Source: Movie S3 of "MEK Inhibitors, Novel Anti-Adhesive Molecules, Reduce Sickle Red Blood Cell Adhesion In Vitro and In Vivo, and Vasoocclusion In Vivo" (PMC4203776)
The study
The author infuses fluorescently labelled human red blood cells, from sickle cell patients or healthy donors, into anaesthetised nude mice. The cells are first treated outside the body with an inhibitor of the kinase MEK, or sham-treated (same buffer and vehicle, no drug). Four hours before infusion the mice receive TNFα to induce inflammation. Vessels under the skin are filmed by intravital microscopy through a dorsal skin-fold window chamber.

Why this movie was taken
It is the comparison with normal cells. The infused cells are sham-treated red blood cells from healthy donors. It is a single grayscale view; brightness comes from the labelled human cells (a DiI label is named for the sickle cells), and fast-moving labelled cells blur to gray within a vessel. The paper filmed venules and arterioles with 10× and 20× magnifications; which vessels are which is not marked here. No clock or scale bar is visible in the frames supplied, and the frame interval is not given.

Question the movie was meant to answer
How do normal human red blood cells behave in the inflamed vessels, and what is blood flow like there?

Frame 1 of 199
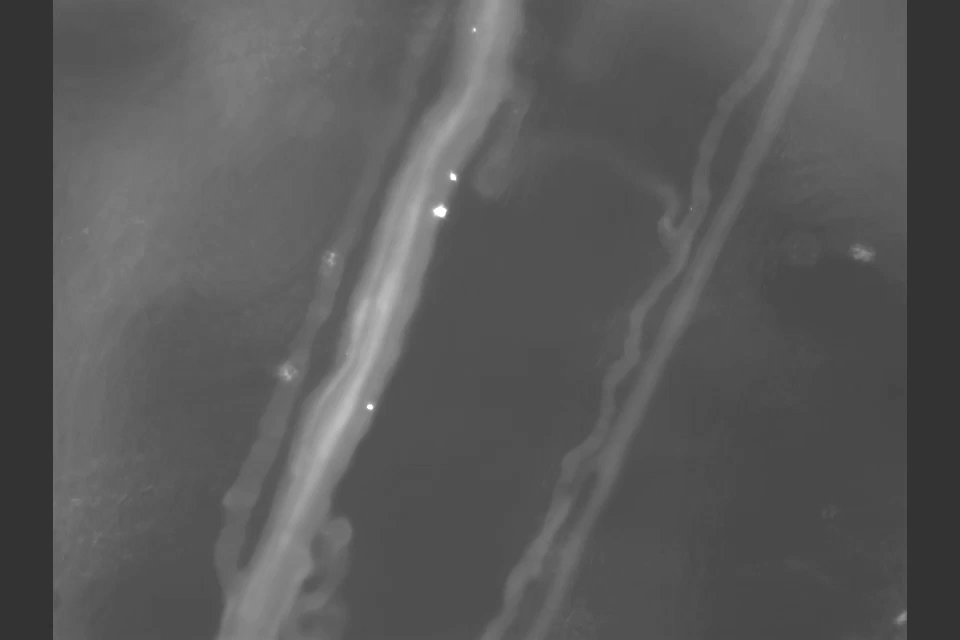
This is the subcutaneous microcirculation of a living mouse, now carrying labelled, sham-treated red cells from a healthy human donor. Arterioles feed capillaries, and venules collect the blood. TNFα given four hours before infusion should have led the endothelium, especially in venules, to display adhesion molecules such as E-selectin, VCAM-1 and ICAM-1. In sickle disease, activated red cells can bind such a wall. Healthy red cells normally have little adhesive activity and deform easily, so this movie tests whether inflamed endothelium alone is enough to capture them.

Blood appears to be flowing through all the main vessels: labelled cells smear into continuous gray along the lumens, with no dark, empty segment or packed plug. The widest vessel carries parallel brighter and dimmer streams, as expected of laminar flow where tributaries have merged without mixing. That and its side branches suggest a venule; the narrow straight and wavy vessels running side by side are probably an arteriole–venule pair.

A few sharp bright spots sit on or near the wide vessel's wall. They could be arrested red cells, but one frame cannot show that they stay put. The ragged, granular patches, some lying away from any clear vessel, look unlike single red cells and are possibly autofluorescent tissue cells or debris.

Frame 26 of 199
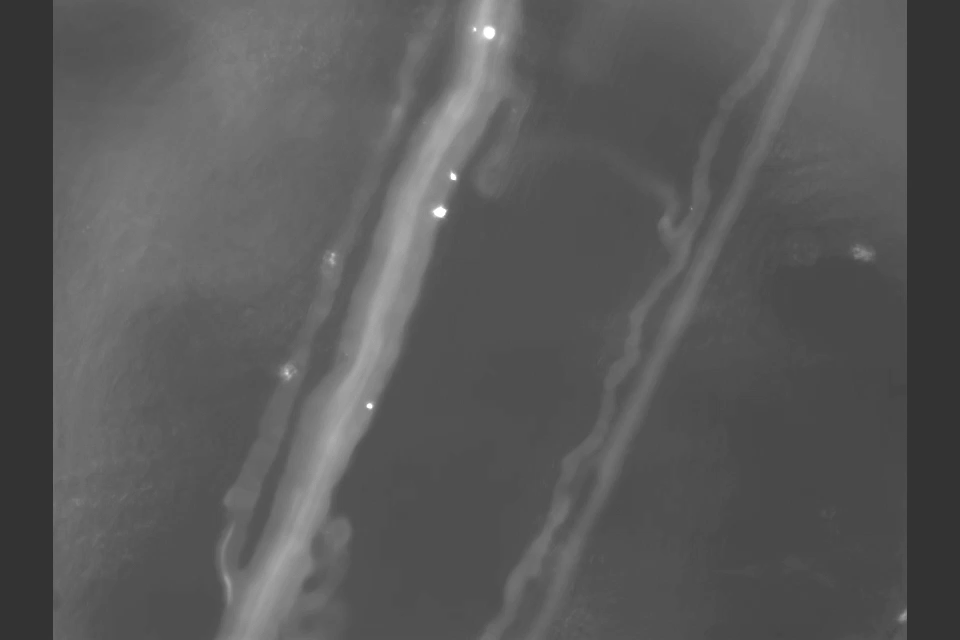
Healthy red cells show how this network is wired, while a few others are held in the wide, probably venular, vessel. A group comes down the wavy vessel at frame 3 and divides at the hairpin bend, lighting the bend and the stretch just past it by frame 5. One share continues along the wavy vessel (frames 7–11). The other crosses the fine arching capillary (7), enters the looping branch (9) and joins the wide vessel (11). A second group takes almost only the crossing route between frames 7 and 17. The wavy vessel therefore supplies this capillary and the wide vessel collects from it, as a venule would. The side vessel also passes a group along, from its upper stretch at frame 7 to its terminal bend by frame 11. No group lodges on the way.

The three bright spots on the wide vessel stay in place, so they are arrested, probably bound to the wall. A larger, round bright cell appears by frame 13 at the wide vessel's far end and slides only about half its own width by frame 26, toward the side-vessel junction, while blood streams past. Adhesion could be slowing it, but its size and roundness leave open a dye-bearing leukocyte or a small cell clump. Inflamed endothelium may thus hold a few cells, far too few to disturb flow.

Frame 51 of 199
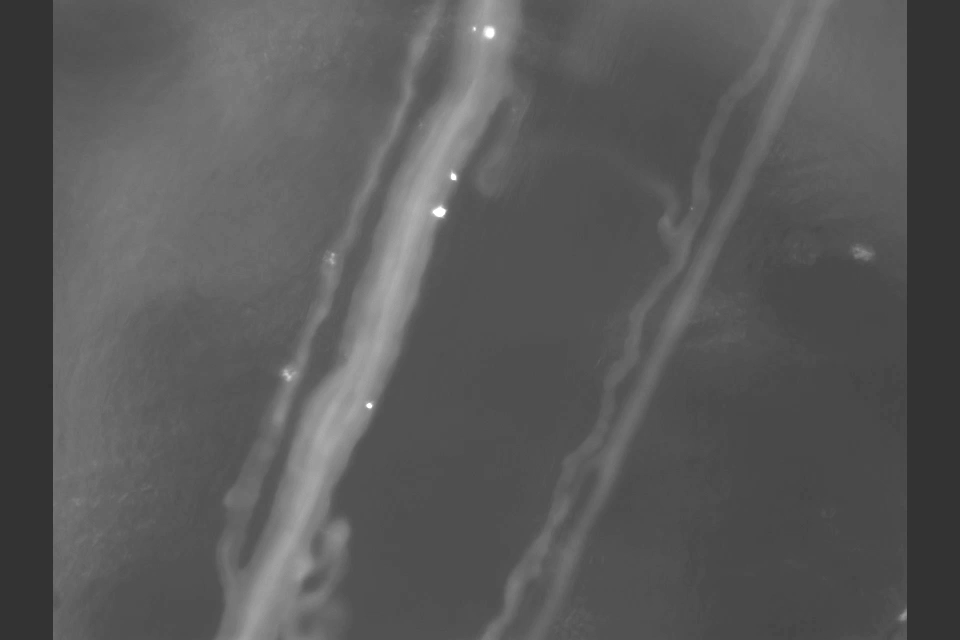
Blood flow continues without new captures, and cells travelling beside the inflamed wall are slowed but not caught. Near the wall opposite the held cells, a short bright streak at frame 43 lies farther downstream at frames 45 and 47 and is gone by frame 49. Each streak begins about where the last one ended, as expected if one small group is being carried along in the slow layer next to the endothelium. Another near-wall strand runs beside the lowest held cell around frame 30 and is gone by frame 34, so these cells pass a cell already stuck there without arresting.

The large round cell no longer creeps; it holds its position as blood passes, which favours firm attachment but does not settle its identity.

In the narrow side vessel, labelled cells move as groups from the upper stretch (frame 36) past both granular patches (38–40) to the lower bend (43), so the patches do not block the lumen; they may be cells in or outside the wall. A new group in the wavy vessel at frame 40 again divides at the hairpin bend (43): part crosses the arching capillary to the wide vessel by frame 49, while part continues along the wavy vessel. The straight vessel stays evenly filled. TNFα-inflamed endothelium thus seems to retain very few healthy red cells here.

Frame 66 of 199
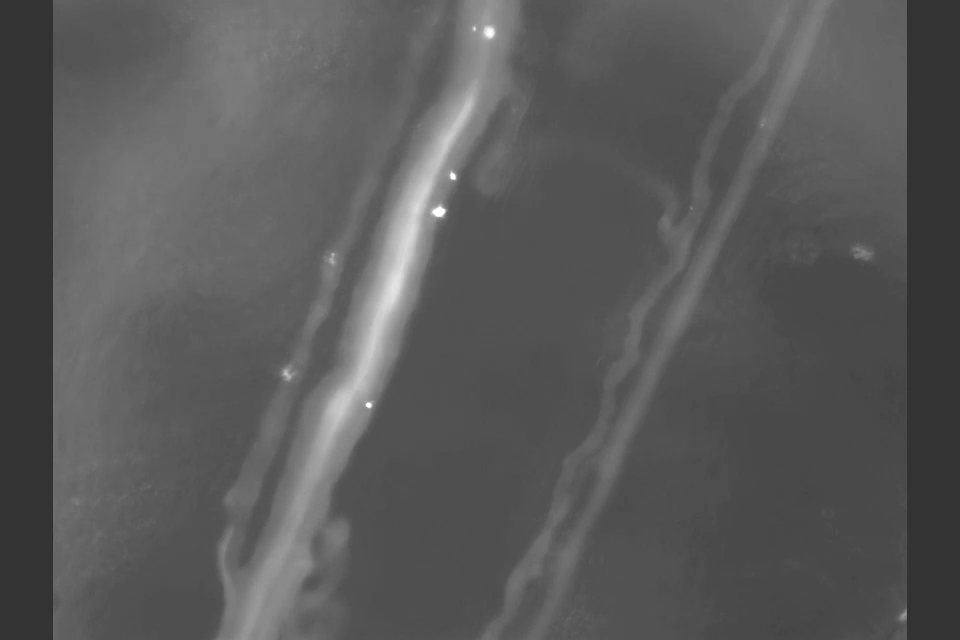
Healthy red cells keep passing through the inflamed vessels as uneven boluses. One shows the direction of flow in the narrow side vessel: labelled cells brighten its upper stretch at frame 51, its middle by frame 53 and its lower bend by frame 56, then clear by frame 59. This order shows that the vessel empties into the wide one, strengthening the venule reading and probably placing the large round cell at the wide vessel's upstream end. The side vessel's upper part then stays dim, probably because fewer labelled cells are entering; this alone does not show that flow has stopped.

By frame 66 a concentrated stream of labelled cells fills the wide vessel's centre, with dimmer blood on both sides. Most of these cells therefore travel away from the endothelium, with little chance to bind. The held cells stay put and gain no neighbours. In the straight paired vessel, a faint spot appears at the wall at frame 64 and has slid slightly along it by frame 66, in the same direction as flow in the wide vessel. It is moving far more slowly than the blood, so it may be a cell being caught, but it has not yet stopped.

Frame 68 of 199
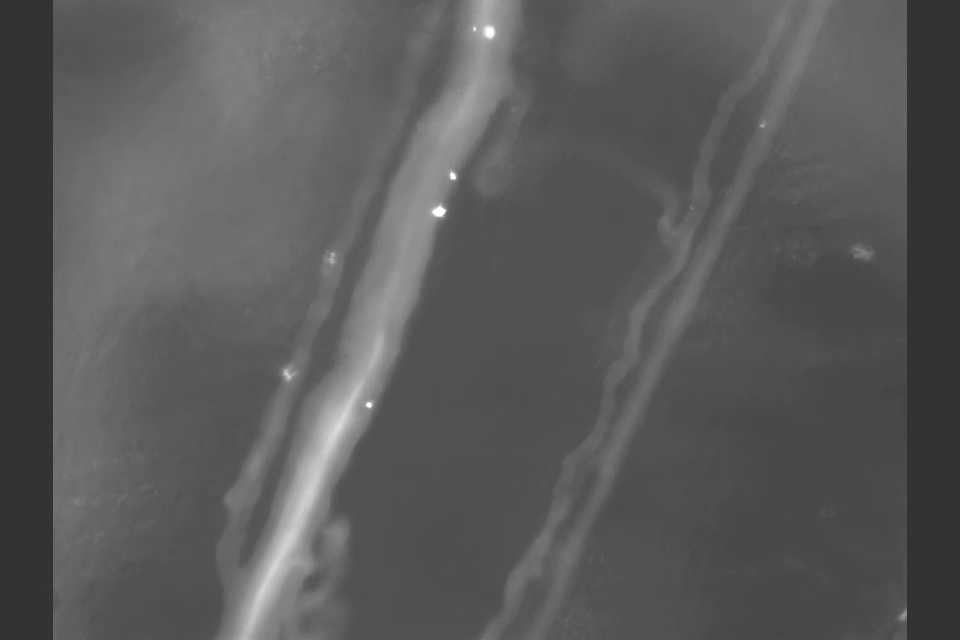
Blood in the wide vessel is carrying the concentrated stream of healthy red cells downstream, from the large round cell's end toward the junction with the side vessel. At frame 67 the stream still fills the upper and middle lumen, but by frame 68 its upstream part has cleared and its bright core reaches the junction. This single step supports the flow direction inferred earlier, which places the round cell upstream. The trailing end narrows to a thin strand beside the lowest held cell and nearer that wall, probably because cells in slower lamina clear last. The stream leaves no new attached cells behind.

The side vessel is still flowing: its terminal bend loses its bright strand while labelled cells brighten the stretch above, so its earlier dimness reflected uneven supply.

The small spot in the straight paired vessel has almost stopped: it moves only slightly farther along the wall by frame 68 and looks sharper and brighter, as a cell would when it comes to rest there. It may be newly arrested, but this interval is too short to establish firm adhesion.

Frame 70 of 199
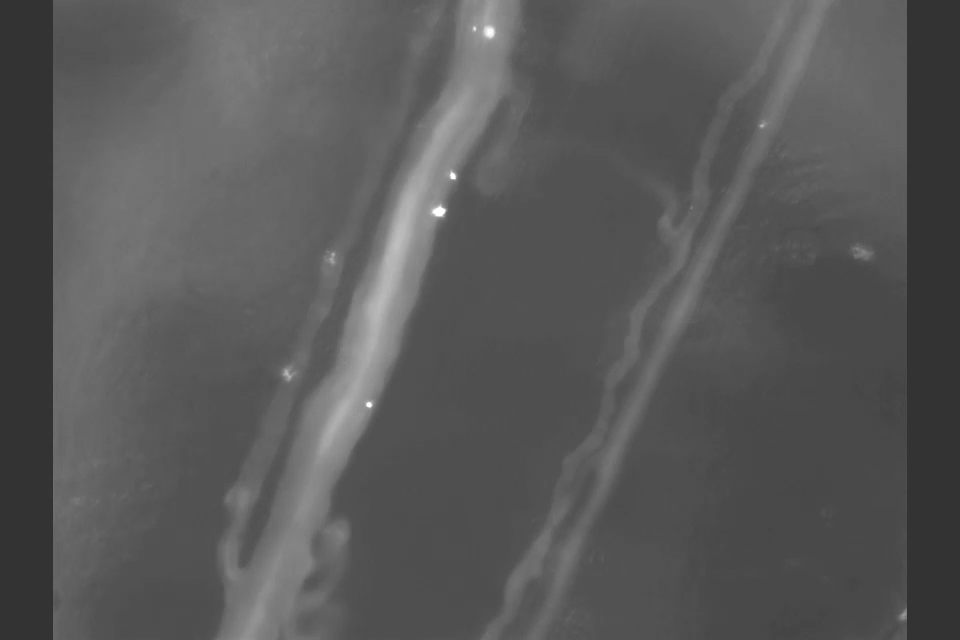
Blood flow has swept the dense bolus of healthy red cells out past the junction, and a second, more diffuse stream of labelled cells now occupies the wide vessel upstream. It fills the centre of the upper and middle lumen and tapers just past the lowest held cell. This fits the front of a new bolus, since cells at the centre of laminar flow outrun those near the wall. The change comes in one step, so a single bolus cannot be tracked here.

The side vessel gives better evidence: the labelled cells just above its terminal bend have moved on, and a thin strand now lines the bend, as expected if it drains into the wide vessel.

All the held cells stay put, as does the small spot in the straight paired vessel, which makes arrest there more likely. The departing bolus leaves no new cells on the inflamed wall.

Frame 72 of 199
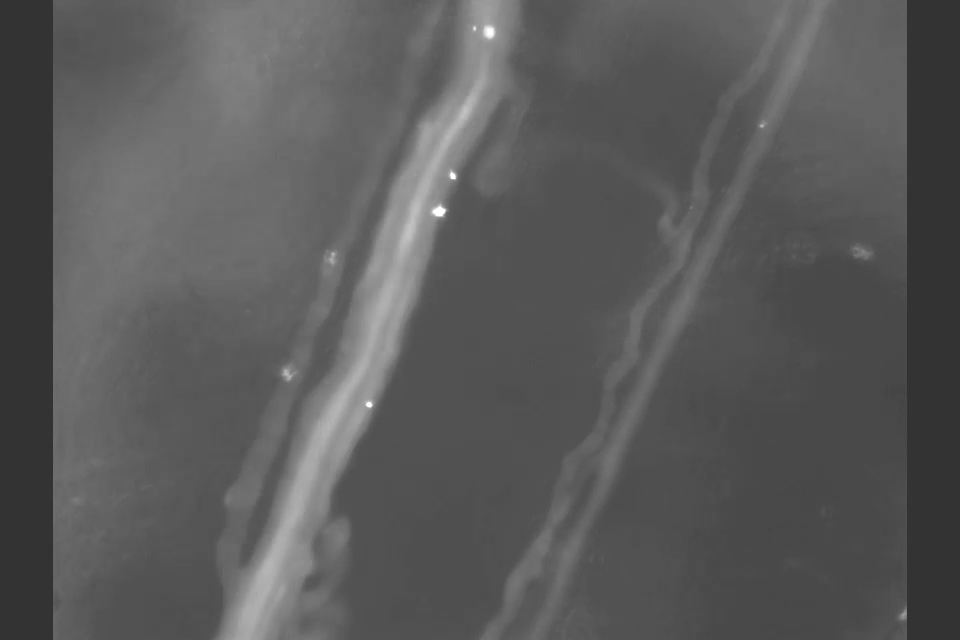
The bolus of healthy red cells has travelled on through the wide vessel and past the side-vessel junction. Its leading end tapered just beyond the lowest held cell at frames 70 and 71, but by frame 72 bright blood continues out of view downstream. This supports reading that taper as a front and agrees with the inferred flow direction, though a single step still cannot exclude a separate stream. Frame 71 is nearly identical to frame 70 and may be a repeat, so it is not evidence that flow paused.

Upstream, the broad stream has resolved into a narrow bright strand with dimmer lanes alongside, probably because inflows carrying different numbers of labelled cells run side by side without mixing. The side vessel's terminal bend has lost its bright strand, so those cells have cleared rather than lodged there.

The held cells and the small spot in the straight paired vessel stay put, and no passing cell joins them. TNFα-inflamed endothelium still lets this dense stream of healthy cells through.

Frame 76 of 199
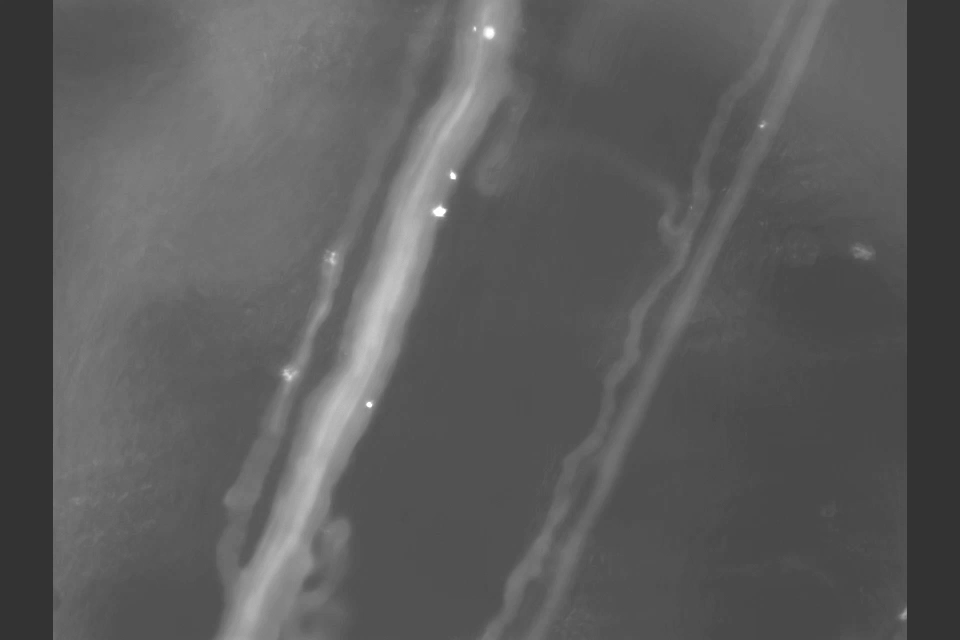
Healthy red cells are travelling down the narrow side vessel again. At frame 74 a bolus of labelled cells brightens its upper stretch; by frame 76 that stretch has dimmed, and a thin strand runs between the two granular patches and just past the lower one. This repeats the order seen at frames 51–56, supporting drainage into the wide vessel and confirming that the lower patch leaves the lumen open. The strand's thinness suggests cells crowded along the vessel axis.

The wide vessel's supply is still uneven: its long strand shortens to a segment beside the lowest held cell at frame 74, then a broader stream fills the centre by frame 76. The small looping branch near its downstream end brightens at its mouth at frame 74 and fades, probably as it delivers a cluster of cells. Frames 73 and 75 nearly repeat their predecessors, so speed cannot be judged.

All the held cells, and the spot in the straight paired vessel, stay put without gaining neighbours; passing cells still do not accumulate on the inflamed endothelium.

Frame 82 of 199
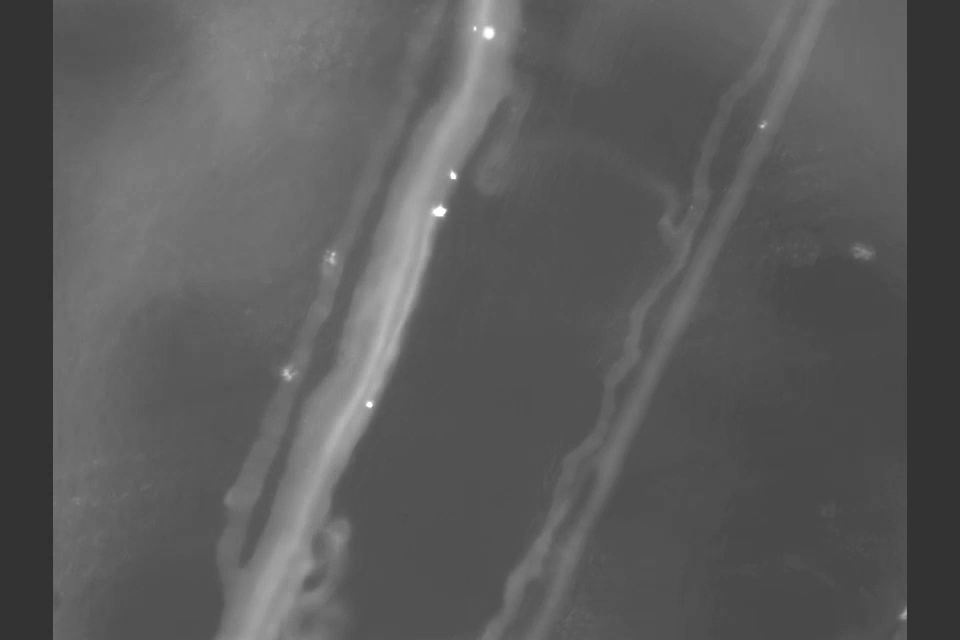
A group of healthy red cells now completes its passage through the side vessel and drains into the wide one. The thin strand seen between the granular patches at frame 76 has become a short, bright streak in the broader stretch below them by frame 78. It runs as a thin line through the terminal bend into the junction by frame 80, and is gone by frame 82. This ordered sequence firmly supports the drainage direction and the venule reading. Its thinness in the bend suggests that these cells keep to the vessel axis. No labelled cells from this group visibly lodge on the way.

In the wide vessel the central stream becomes weaker, and by frame 82 a bright lane runs close to the wall between the middle and lowest held cells. These passing cells have a better chance of touching inflamed endothelium than those at the centre, yet no new arrest is visible so far. All the held cells, including the one in the straight paired vessel, remain in place without obstructing flow.

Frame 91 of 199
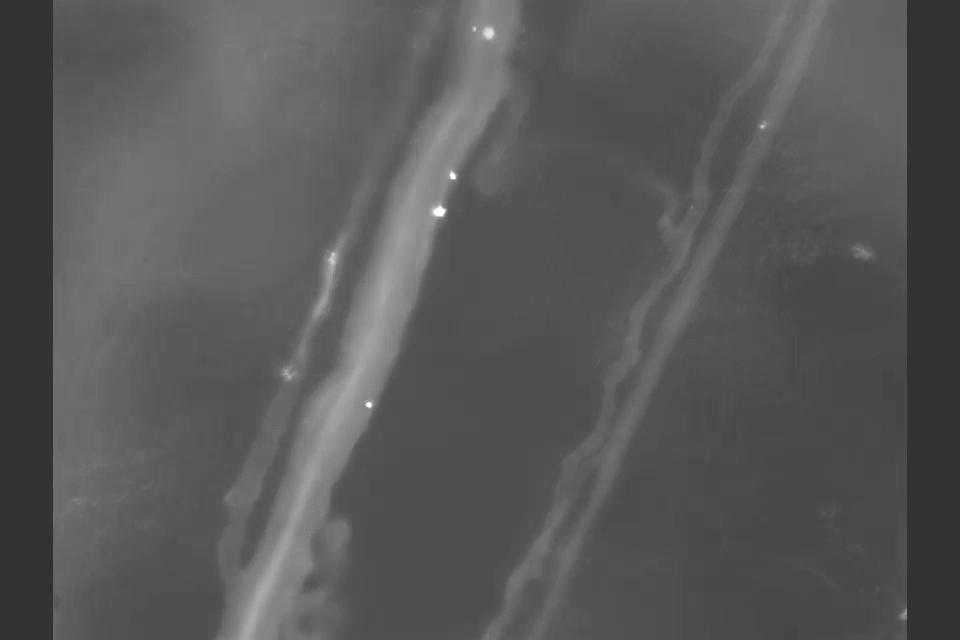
Another bolus of healthy red cells crosses the wide vessel and leaves the inflamed wall as it was. The lane of cells near the wall at frame 82 is gone by frame 85, with no new cell attached along its path. A central stream replaces it. Its trailing end then moves steadily downstream: the upper lumen is still bright at frame 87, the bright core is beside the lowest held cell by frame 89, and only the stretch around the junction remains bright by frame 91. This multi-step sequence supports the wide vessel's flow direction better than the earlier single steps did.

In the side vessel, a new group brightens the upper stretch at frame 89 and forms a bright strand between the granular patches by frame 91. The similar advance over frames 74–76 suggests that transit has not slowed, so the patches probably add little resistance.

The held cells remain in place without recruiting others. Inflamed endothelium alone still appears to capture healthy cells only rarely.

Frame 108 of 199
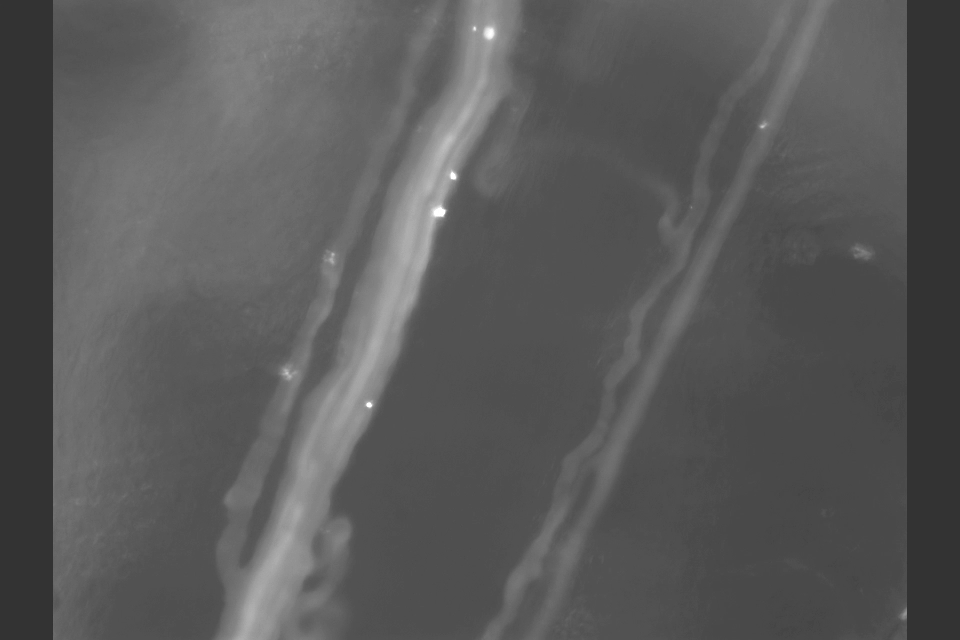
The inflamed network keeps clearing healthy red cells with no new arrests. In the side vessel, the group between the granular patches at frame 91 is just below the lower one by frame 94 and has left that stretch by frame 97. Another group appears there at frame 99, lights the terminal bend at frame 102 and is gone by frame 105, so drainage continues in repeated pulses.

In the wide vessel, a narrow, dense stream has entered by frame 105 and tapers just past the middle held cell. At frame 106 its core lies beside the lowest held cell and reaches toward the junction, again along the axis. By frame 108 it has passed, and several parallel strands run the vessel's length, one along the wall between the middle and lowest held cells. A similar wall lane at frame 99 had gone by frame 102 without leaving an attached cell, so proximity to inflamed endothelium is not enough for capture.

The fine arching capillary from the hairpin bend shows its outline but no distinct group of labelled cells crossing it, as the wavy vessel that supplies it is evenly filled. The spot in the straight vessel has stayed since it stopped at frame 68, making firm arrest likely.

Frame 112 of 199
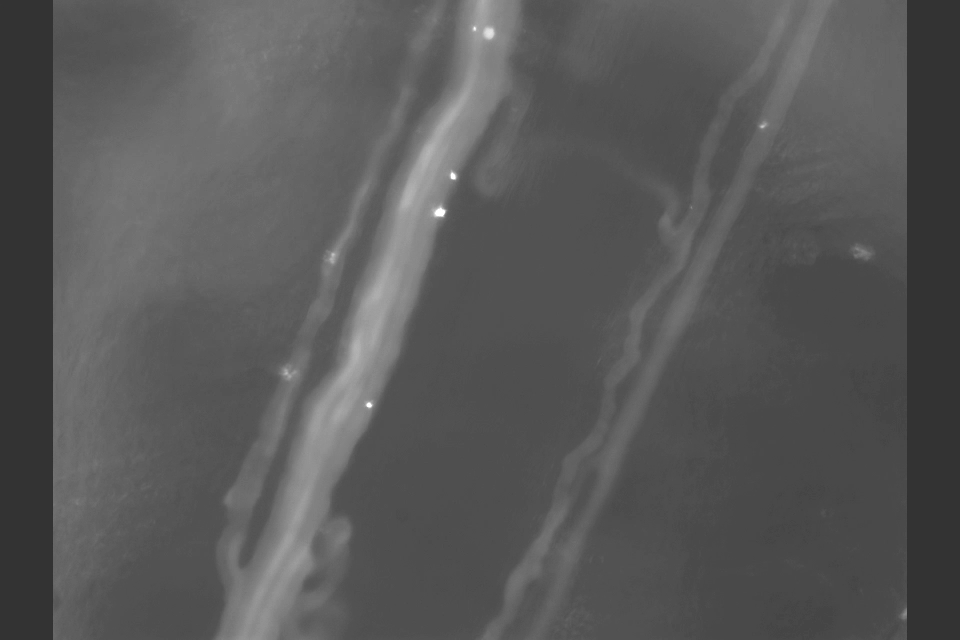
Healthy red cells travelling next to the inflamed wall slide past a cell already held there and move on. The near-wall lane that lay between the middle and lowest held cells at frame 108 has shifted downstream by frame 110, running alongside the lowest held cell and just beyond it. By frame 112 it has gone, leaving no new attached cell. Bright blood in the upper and middle vessel now lies more toward the opposite side, probably because the upstream inflows are again delivering different numbers of labelled cells.

The side vessel keeps draining: a faint group below the lower granular patch at frame 110 gives way to a thin strand in the terminal bend at frame 112, as another group enters the upper stretch and reaches the upper patch.

The large round cell keeps its place but has lost roughly 40% of its brightness since it arrived. The tiny spot right beside it has dimmed far less, so a focus shift or bleaching alone does not explain the loss; the cell may be flattening against the wall or losing dye. Detachment is not seen. The other held cells also stay put and gain no new neighbours, which suggests that they do not act as seeds for capturing healthy cells.

